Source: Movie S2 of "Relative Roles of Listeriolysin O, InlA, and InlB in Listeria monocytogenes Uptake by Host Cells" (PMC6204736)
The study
The authors compare how three factors of the bacterium Listeria monocytogenes (the surface proteins InlA and InlB, and the secreted pore-forming toxin LLO) contribute to bacterial attachment to, and uptake by, several human cell types. InlB can bind the host receptor c-Met.

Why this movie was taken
It is part of a test of how human hepatocyte cell lines respond to purified recombinant InlB; no bacteria are added. The cells should be Hep3B, kept at 37°C. Single panel, transmitted light, no fluorescent marker (the methods say DIC, 63× objective; the movie legend says phase contrast). One image every 20 s for 15 min (46 frames). InlB is added 5 min after imaging starts, to a final 1 nM; a "+InlB" label is present in the last frame. The black arrow was drawn by the authors. Scale bar 10 µm.

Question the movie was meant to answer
Does adding InlB change the appearance or behaviour of these cells compared with before its addition, and if so, how, where and when?

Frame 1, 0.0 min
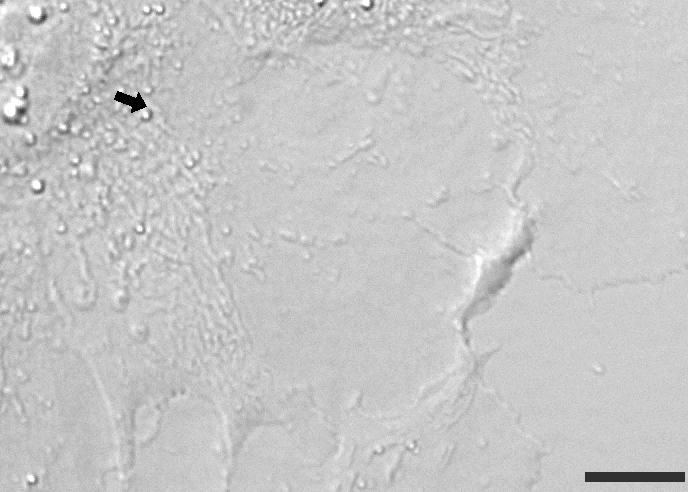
These human hepatoma cells, probably Hep3B, are adherent epithelial cells whose membrane shape depends on a cortical actin network. They normally sense hepatocyte growth factor through the receptor tyrosine kinase c-Met. In other cells, InlB binds c-Met and activates PI3-kinase and Rac1, driving Arp2/3-dependent actin assembly; the resulting ruffles can close into macropinosomes, and *Listeria* uses this pathway to enter. Adding InlB without bacteria asks whether receptor stimulation alone remodels the surface here, so the first 5 min serve as each cell's own control.

Before InlB, the cells are well spread. Organelles crowd the thicker cytoplasm: round refractile bodies are probably lipid droplets, common in hepatocyte lines, and the winding threads streaming outward are probably mitochondria. A broad, smooth, very thin region beside them holds only scattered short rods and granules, as expected of a flat lamella, though its outer boundary is hard to trace. Concave margins between tapered strands suggest tension between adhesions. The thick, elongated ridge with fine processes could be a fold, a contracted margin or part of a neighbour. The authors drew the arrow to point out membrane ruffles, but at this moment it lies on granular cytoplasm a few microns from the thin lamella, with no broad ruffle or large clear vacuole beside it. One frame cannot show how active the membrane already is.

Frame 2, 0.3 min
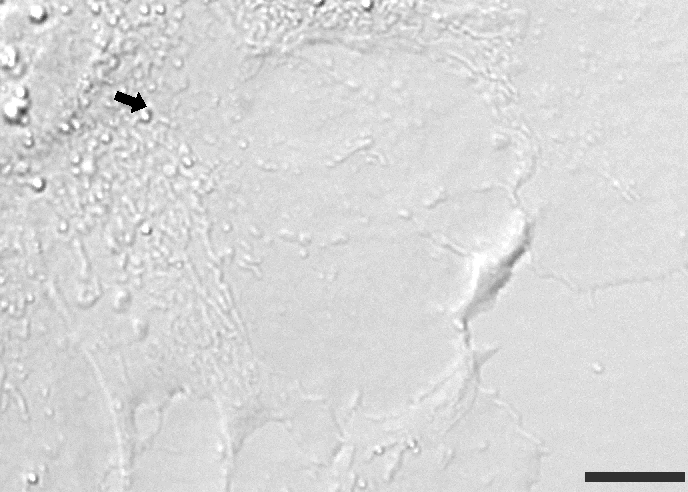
Even without InlB, the cells' interior is already in motion while their overall architecture holds. In 20 s, many small granules and short mitochondria-like threads in the thick cytoplasm have shifted by about a micron or less or changed orientation, whereas the larger refractile bodies, probably lipid droplets, have barely moved. This fits ordinary motor-driven transport and jostling in crowded cytoplasm. A pale round body now stands out a few microns from the arrow; it could be a vesicle, but a slight focus change could also have revealed it.

The thick ridge beside the thin lamella has a smoother, sharper profile, while its anchoring strands stay in place. That modestly favours a flexible membrane fold or margin, perhaps reshaped by cortical actin, although focus may contribute here too. The concave margins and their tapered strands are essentially unchanged, so no clear advance or retraction occurred. Organelle motion and small edge changes therefore belong to the baseline and cannot by themselves count as an InlB response.

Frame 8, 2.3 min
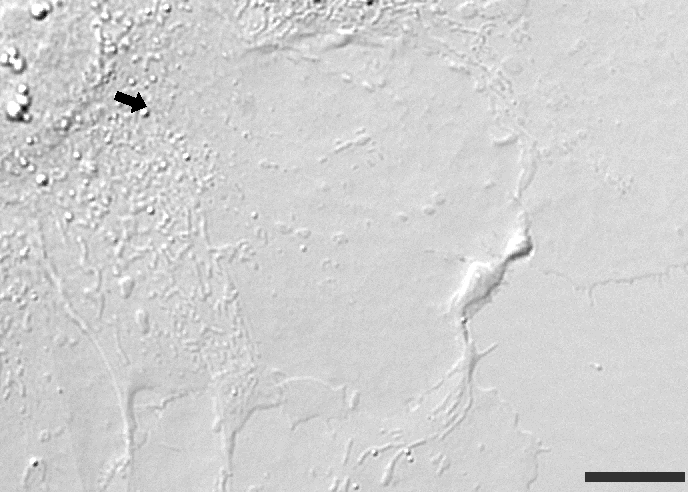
Before InlB arrives, these cells are already ruffling at a low level, so some actin-driven membrane remodelling does not require the added ligand. The thick ridge beside the thin lamella narrows in its middle from about 1 min and becomes two lobes, the outer one a compact knob by 2.3 min. Its attachment strands stay in place, which strengthens the reading of a flexible fold or margin, probably reshaped by local actin assembly and myosin tension. A second fold rises along the border between thin lamella and neighbouring granular cytoplasm, is most prominent around 1.7–2.0 min, then flattens: a rise and fall within about a minute, typical of a ruffle. Serum factors or basal Rac activity could drive it.

Near the arrow, mitochondria-like threads keep bending and reorienting without a ruffle or large vacuole forming. They look shorter and more granular by 2.3 min, but a focus shift prevents reading this as fragmentation. An InlB response must therefore exceed this local, transient activity.

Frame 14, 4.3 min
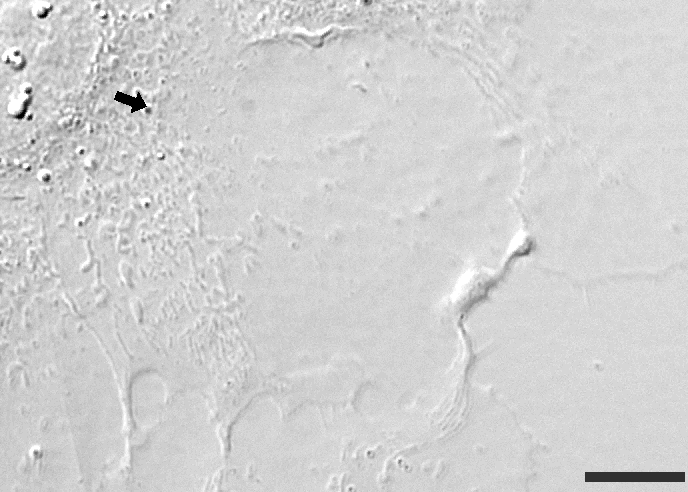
Still without InlB, the cells start a second round of ruffling, so spontaneous membrane activity here recurs. The fold between the thin lamella and the neighbouring granular cytoplasm is low until about 3.0 min, sharpens into a line by 3.3 min, then buckles into a wavy, kinked ridge about 10 µm long by 4.3 min. It rises where the earlier ruffle flattened, suggesting a persistent site of actin assembly, perhaps a cell margin with locally active Rac. Focus drifts over this period, but cannot easily explain the ridge's changing shape.

Between the basal strands, the thin margins also reshape: one rounds into a loop from about 3.0 min, while a faint veil beside it becomes broader. The two-lobed fold and its main anchors persist. Near the arrow, no ruffle or large vacuole appears. Mitochondria-like threads look elongated again around 3.0–4.0 min, arguing against fragmentation at 2.3 min. Ruffling at this border after InlB would therefore be weak evidence of a response unless it clearly intensifies or spreads.

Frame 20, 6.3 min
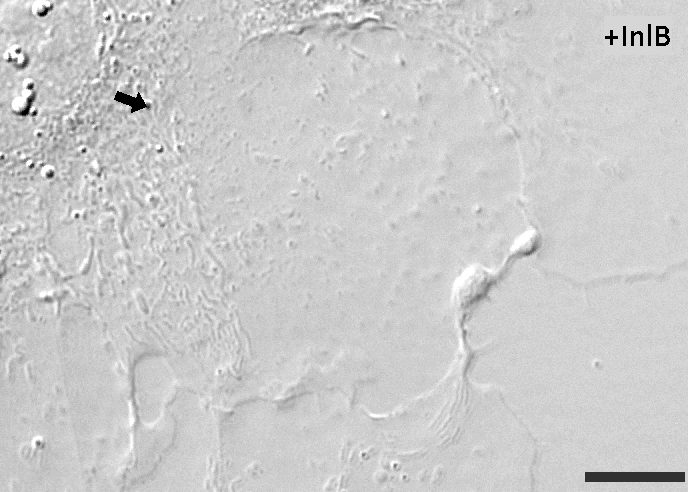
Just over a minute after InlB addition, which lies between 4.7 and 5.0 min, the cells begin remodelling margins that had been fairly stable, an early change that could reflect c-Met signalling to Rac and Arp2/3. The thin margin between the basal strands loses its scalloped arches by 6.3 min and becomes a straighter, ridged edge with a rough veil behind it. A new curved stretch near the fan of strands appears from 6.0 min. On the neighbouring granular cytoplasm, across the strands from the lamella, a short fold thickens by 6.3 min where only fine curved strands ran before InlB. The upper surface of the lamella also starts to roughen with small specks. Membrane activity has thus probably spread beyond its baseline site.

The original ruffling border, between lamella and granular cytoplasm, is wavy and broken again at 6.0–6.3 min, but no stronger than in its two baseline rounds, so this is weak evidence. The two lobes stay round and anchored, perhaps through cortical tension. Beside the arrow, fine threads emerge by 6.3 min, possibly mitochondria; no large vacuole forms.

Defocus at 5.0–5.3 min hides the onset, and fluid addition itself could disturb the membrane, so causation remains tentative.

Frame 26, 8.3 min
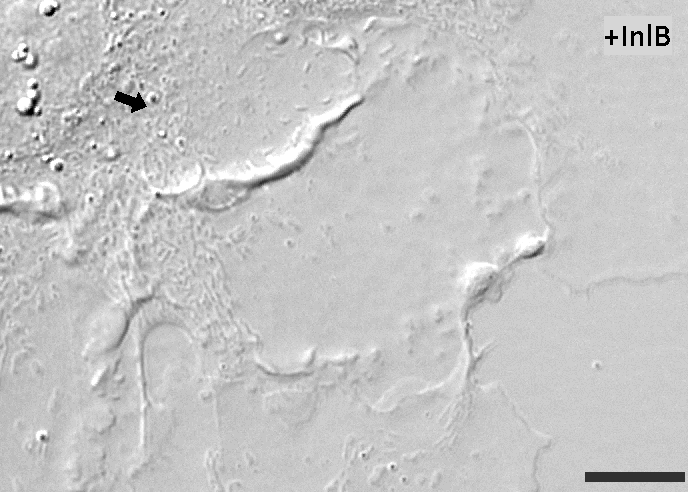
The cells now ruffle vigorously on their upper surface, well beyond the InlB-free baseline. Short folds appear across the formerly smooth lamella at 6.7 to 7.0 min, join into a broken crest by 7.3 min, then thicken and lengthen. By 8.3 min they form one steep ridge about 23 µm long, over twice the earlier border ruffle. From 7.3 min the ridge also shifts a few microns toward the thick cytoplasm near the arrow, as a dorsal ruffle would. It arcs toward the original ruffling border, which itself rises into branched folds at 7.0–7.7 min, stronger than in either baseline round, then subsides. Together they may become a circular dorsal ruffle, like those that HGF induces through c-Met in other cells (PMC11507850) and that EGF and insulin induce in Hep3B (PMC9264614). Coordinated PI3-kinase, Rac and Arp2/3 activity is the probable driver.

A second sheet, on the neighbouring granular cytoplasm across the strands, is large by 6.7 min, tall and pleated by 7.3 min, and collapses between 8.0 and 8.3 min. The basal margin sends a low ridge inward. An oval pocket beside the main ridge at 8.0 to 8.3 min might be a macropinocytic cup, but no sealing is visible. The timing, size and spread strengthen the case for an InlB response.

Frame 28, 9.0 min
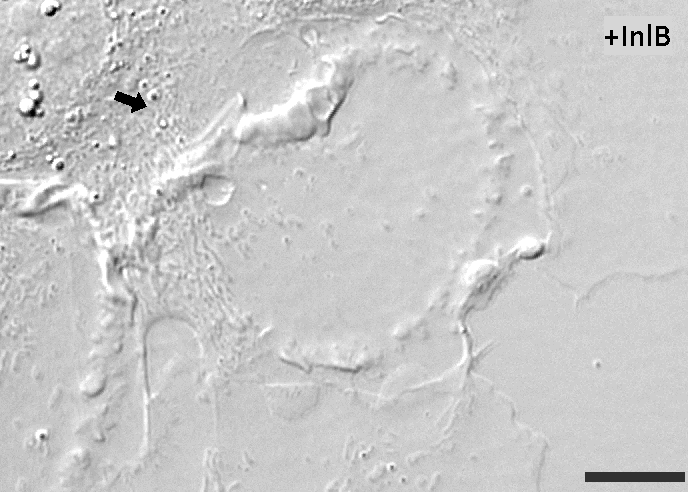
The cells are turning the single tall ridge into folded sheets and cup-like pockets while ruffling spreads around the thin lamella. By 8.7 min the crest breaks unevenly; by 9.0 min its sheets have toppled and crumpled a few microns toward the thick cytoplasm near the arrow, as if Arp2/3-built actin were losing support in places while membrane still protrudes in others. A rimmed pocket appears in the ridge at 8.7 min, and the oval pocket beside it, still where it lay at 8.0 min, becomes compact and sharply outlined, about 3 µm across. The rim of this compact pocket is shaded opposite to the raised folds, as expected of a fluid-filled hollow rather than a curled sheet. Both are macropinocytic candidates, but neither visibly seals or travels inward.

Short folds also line up inside the far margin, and new ruffles rise at the base of the strands, bridging toward the neighbouring sheet. The original ruffling border has sunk to remnants a few microns from the ridge's far end, so it does not complete the circle I suggested. Instead a broken ring, roughly 30 µm wide, now surrounds the lamella. This spread fits receptor signalling across the surface, although it is not yet a closed circular ruffle.

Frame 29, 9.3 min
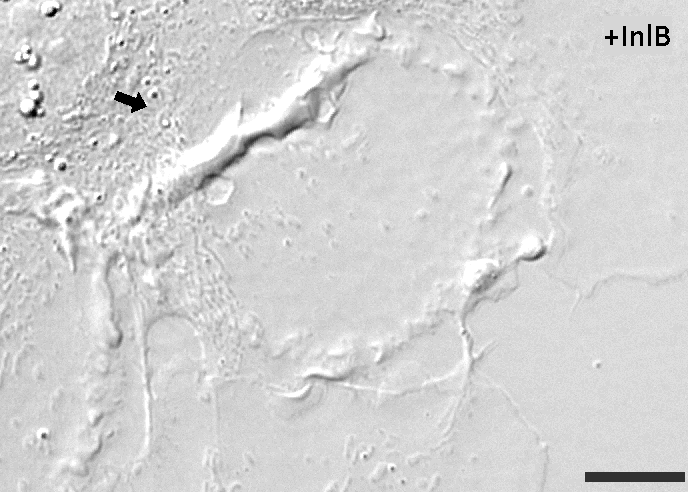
The cells rebuild the crumpled dorsal sheets into one steep wall within 20 s, so the toppling at 9.0 min was not the end of this ruffle, and my suggestion that its actin was losing support now looks too strong. The wall is straighter, about 30 µm long, bridges the gap between the two former sheets and reaches the original ruffling border at its far end, with little net advance toward the thick cytoplasm. Probably Arp2/3-driven assembly continues beneath it while myosin tension draws the folds into line.

Elsewhere the ring keeps reorganising: short folds inside the far margin partly merge into a fold about 5 µm long, and the basal margin replaces its inner ridge with sharp, curled folds nearer the edge. On the neighbouring cytoplasm across the strands, the earlier sheet is reduced to a crumpled remnant, while a smooth, elongated fold rises beside the strands.

The pocket beside the wall becomes angular and sharper but stays exactly where it formed, while the wall over it topples and is rebuilt. This fits a fluid pocket separate from the wall, perhaps a macropinosome or a cup; no sealing is visible.

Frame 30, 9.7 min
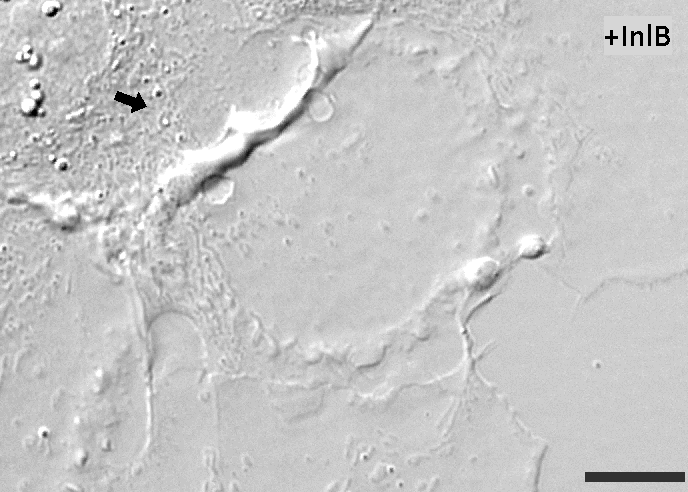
The cells keep the main dorsal ruffle going while smaller folds around it collapse, so the response is now a patchwork of short-lived ruffles around one persistent wall. The wall keeps roughly its length and position, but its free edge draws into peaks separated by a scalloped sheet leaning toward the thick cytoplasm. Actin probably still supports the base while the thin upper membrane bends freely.

The smooth fold beside the strands disappears within 20 s, the far-margin fold shrinks to a remnant, and the curled basal folds flatten. Just inside that basal margin, low crests link into a scalloped ridge running from the fan of strands to the lobes; its inner front has moved about 4–5 µm toward the lamella's centre since 7.3 min, so ruffling there is travelling inward.

Beside the wall, where the ridge held a pocket at 8.7 min, the angular outline rounds into a body about 3 µm across, its rim shaded opposite to the folds. The older pocket barely changes. Both look more like fluid-filled pockets than folds, and rounding is what a macropinosome would do, but neither visibly seals or travels inward, so uptake remains unproven.

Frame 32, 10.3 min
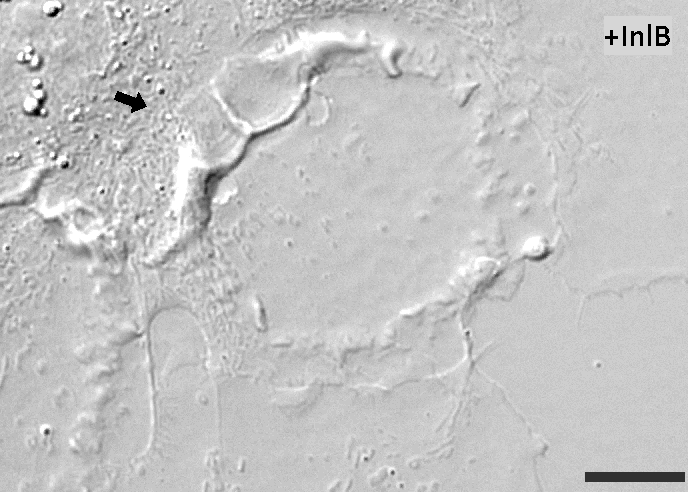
The cells turn the main dorsal wall into a branching set of thinner folds, so the "one persistent wall" of my last note was itself temporary. At 10.0 min its middle narrows while both ends bend around the lamella. By 10.3 min one end follows the far margin as a thick fold with a hooked tip, and the other runs toward the strands. A side branch from the middle helps frame a basin roughly 9 µm across, facing the thick cytoplasm beyond the arrow. Probably Arp2/3-driven assembly moves to new sites while the old crest loses height. The basin resembles a large macropinocytic cup, but has not closed.

The two smaller bodies beside the wall persist in place: one narrows and brightens against the wall's foot, the other stays outlined with a slightly dented rim. Their persistence while the wall is rebuilt fits pockets separate from it. The inner lobe collapses into a crumpled fold with a thin veil, while its outer partner stays round. Across the strands, the neighbouring cytoplasm regrows a wavy ridge, and bumps multiply beside the strands, so remodelling remains widespread five minutes after InlB.

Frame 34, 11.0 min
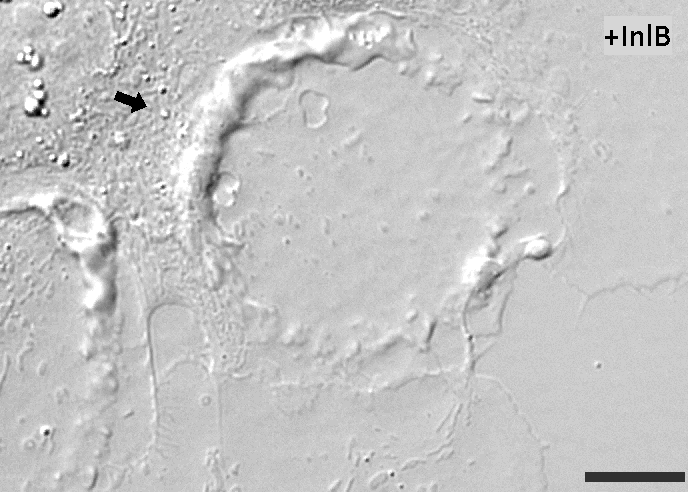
The cells replace the branched dorsal folds with one thick, curved wall about 35 µm long, set several microns closer to the thick cytoplasm near the arrow. By 10.7 min the basin's outer rim thickens as its inner rim thins; by 11.0 min the inner rim has gone except for a short spur. Actin assembly has probably switched to the outer fold, so the ruffle advances partly by handover between folds. The basin loses a wall with no large vacuole left behind, which argues against uptake there.

With bumps around the other margins, the lamella is again enclosed by a broken ring about 27 µm across inside. Circular dorsal ruffles in other cells typically expand before they contract (PMC5481797), and the arrow side has expanded since about 7.5 min, although the basal and strand sides have crept inward.

On the neighbouring side, across the strands, the wavy ridge crumples, then rises as a tall fold turning down the row of bumps, with a rimmed pocket about 4–5 µm across at its bend; this corner could belong to a second ring cut off by the field edge. The two small bodies inside the wall keep their places as the wall moves outward, one now standing free of it. That fits fluid pockets left behind by the ruffle, but sealing is not shown.

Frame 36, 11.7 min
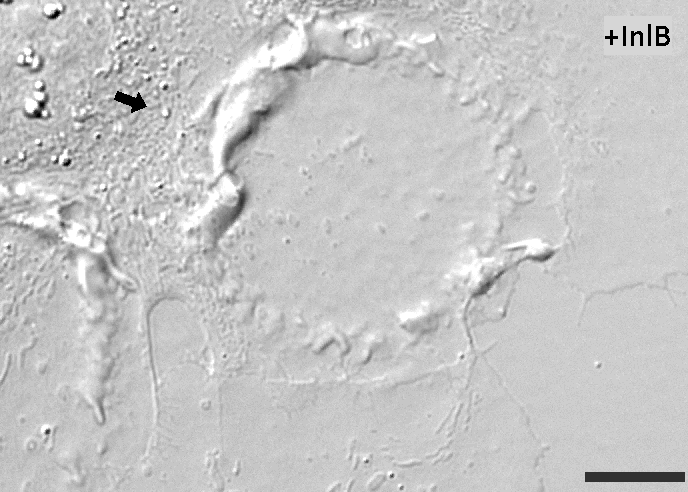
The cells reverse the outward advance of the main dorsal ruffle and break it in two, so the outward movement I described at 11.0 min was only one phase. At 11.3 min the wall is still continuous and lengthens toward the strands. Within the next 20 s it pinches, and its middle shifts about 3 µm back over the lamella. One part is now a broad, leaning sheet, the other a short, rolled fold; a small remnant stays on the arrow side. Probably the actin support weakens locally and the membrane topples.

The heart-shaped body persists to 11.3 min, then vanishes completely within 20 s where it lay, after some 2.7 min in one place, and the rolled fold covers the other body's position. So abrupt a loss suggests an unsealed pocket reopening onto the surface; in macrophages, even rounded pockets that fail to seal collapse back into the membrane (PMC8355319). A macropinosome leaving focus cannot be excluded.

On the neighbouring side, the rimmed pocket collapses into pleats without leaving an obvious vacuole. The rounded outer lobe is drawn into a fold, while basal bumps regrow as sharper folds, so ruffling remains widespread.

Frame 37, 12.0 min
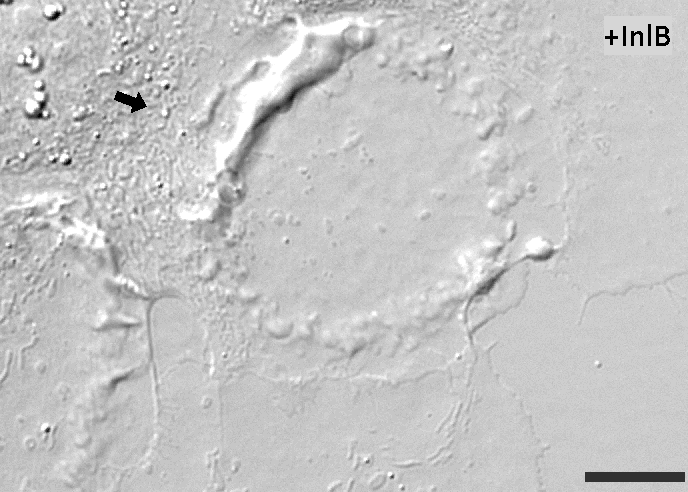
The cells rebuild one part of the broken dorsal ruffle and lose the other. The broad sheet that was leaning over the lamella pulls into a steep, nearly straight wall about 20 µm long, while the short rolled fold collapses within 20 s to a crumpled remnant. Actin assembly and tension probably still support the longer piece, whereas the shorter one has lost its support. On the arrow side, the small remnant lengthens into a thin fold parallel to the wall, perhaps a new assembly site.

Rounded, rimmed bodies about 3 µm across now sit at both ends of the wall. One lies where the older pocket has been since 8.0 min, so it is probably that pocket, now overlapped by the remnant; the other lies where the sheet already held a pocket. Round outlines modestly favour closing macropinocytic cups, but for the second a curled fold end remains possible, and no sealing is visible.

On the neighbouring side, the tall fold breaks into short, separate pleats. Basal and far-margin folds flatten into bands of low bumps, and the outer lobe rounds up again. Ruffling remains widespread, but is lower away from the wall.

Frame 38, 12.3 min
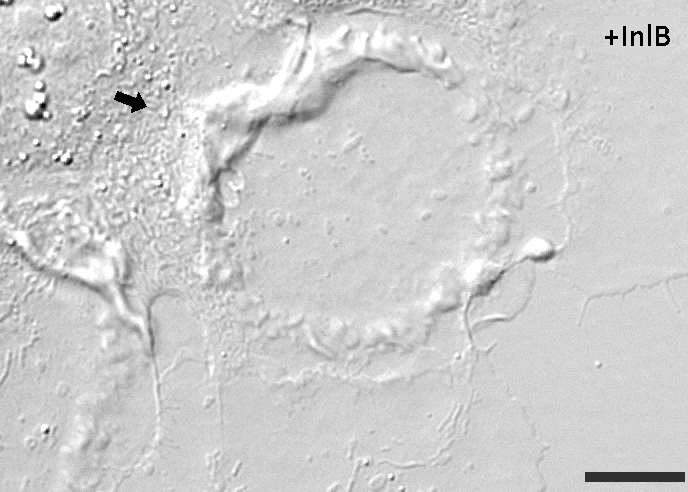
The cells let the steep dorsal wall fall open into a broad, thin flap while extending the ruffle along the far margin, to about 30 µm in total. The end near the arrow fans several microns over the thick cytoplasm, covering the place where the thin parallel fold lay. That fold has probably merged with the flap or been buried beneath it, so it did not become a separate wall. Arp2/3-driven assembly probably still feeds the base and the new far-margin stretch, while the unsupported upper membrane topples outward.

The rounded body at the far end vanishes where it stood, as a curled fold end or open cup would. The one near the thick cytoplasm is uncovered in its old place as a two-lobed body about 4 µm long, with rims still shaded opposite to the folds. Having outlasted the toppling and rebuilding of the wall above it for over four minutes, it is better explained as a fluid pocket than as a curled fold end.

On the neighbouring side, the upper pleats are replaced within 20 s by a tall, taut sheet about 15 µm long, as the lower ones flatten into bumps. Ruffling away from the wall is therefore shifting site rather than steadily declining.

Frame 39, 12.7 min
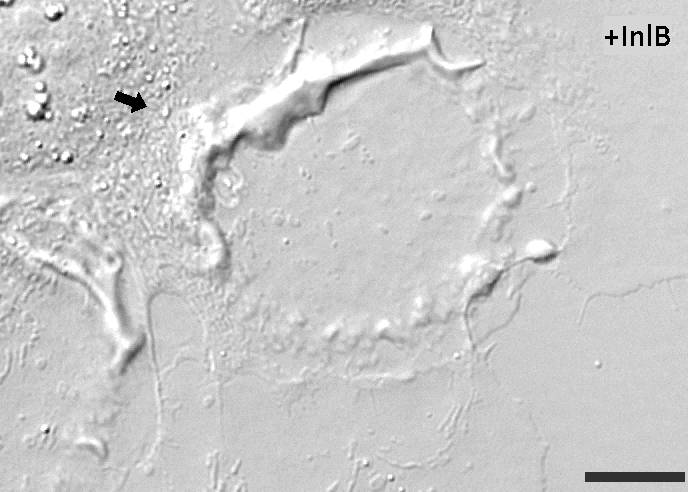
The cells pull the toppled dorsal flap back into one steep, nearly continuous wall, now about 40 µm along its length, the longest ruffle so far. The sheet that fanned over the thick cytoplasm near the arrow largely withdraws within 20 s, leaving low remnants, while a scalloped part leans over the lamella. The crumpled far-margin stretch tightens into a straight crest with a sharp corner and short bent end. Probably Arp2/3-driven assembly sustains the base as myosin tension straightens the sheet; toppling is therefore reversible.

Toward the strands, the wall gains a curled fold about 5 µm long. The two-lobed body stays in place as the wall above it changes again, consistent with a separate fluid pocket; sealing and inward travel are still not seen.

On the neighbouring side, the taut sheet gathers into a narrow Y-shaped fold, with a small crescent rising below it. The bumps on the ring's opposite side sharpen into short folds, whereas the basal ones stay low, so the broken ring keeps remodelling unevenly.

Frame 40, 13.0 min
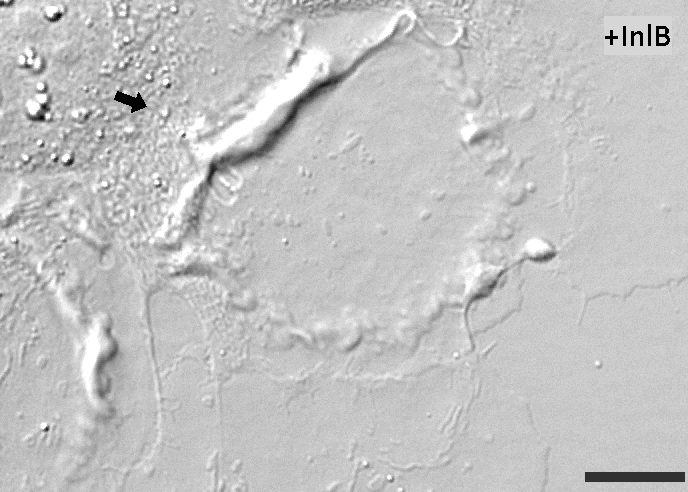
The cells tighten the main dorsal wall while their far-margin ruffle gives way, so the ~40 µm crest at 12.7 min was a brief maximum. The scalloped sheet leaning over the lamella pulls into a smooth, steep wall about 15 µm long, probably because myosin tension draws the membrane taut over an actin-supported base. Toward the far margin the crest thins, and its sharp corner opens into slender loops, suggesting lost height there. The end nearer the strands swings about 5 µm over the thick cytoplasm, leaving a separate short fold beside it.

That fold and the basal bumps, now linked into a low scalloped ridge, make this side of the ring more continuous. On the opposite side, short folds flatten as a new peak rises nearby.

The neighbouring Y-shaped fold collapses to remnants while a compact fold stands several microns farther from the arrow. The two-lobed body is sharper and still in its original place, a lasting pocket whose sealing remains unproven.

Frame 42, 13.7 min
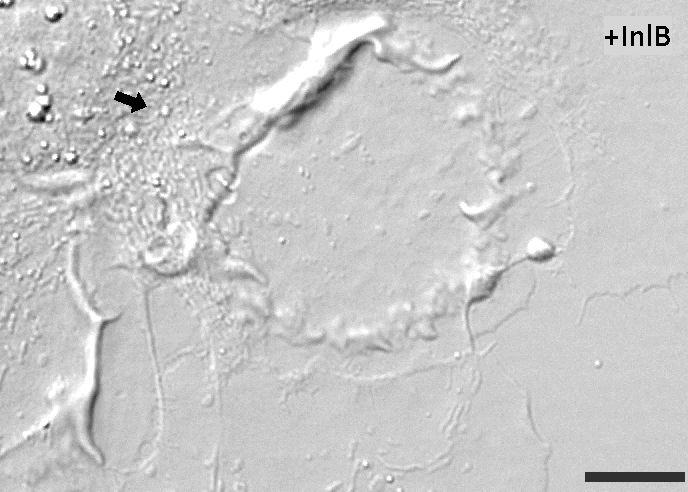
The cells shift the bulk of the main dorsal wall along its length toward the far margin, so the collapse there at 13.0 min was temporary. The tall stretch stays about 15 µm long but now sits roughly 6 µm farther along, with a hooked fold rebuilt at its end. The part nearer the strands thins to a narrow crest, as if Arp2/3-driven assembly were being redistributed along one ruffle. Its foot spreads into a transverse fold by 13.3 min, then within 20 s a rimmed, cup-like ring about 5 µm across stands there, a good macropinocytic-cup candidate, though still unsealed.

The thinned crest now crosses the two-lobed body, which stays recognisable on both sides of it. The crest passes over the body without carrying it along, which supports a pocket or vesicle lying beneath the ruffle.

On the neighbouring side, the compact fold opens into a broad sheet, then tightens into a slender fold over 20 µm long. Basal bumps sharpen and a crescent rises opposite the wall, so ruffling remains vigorous over eight minutes after InlB.

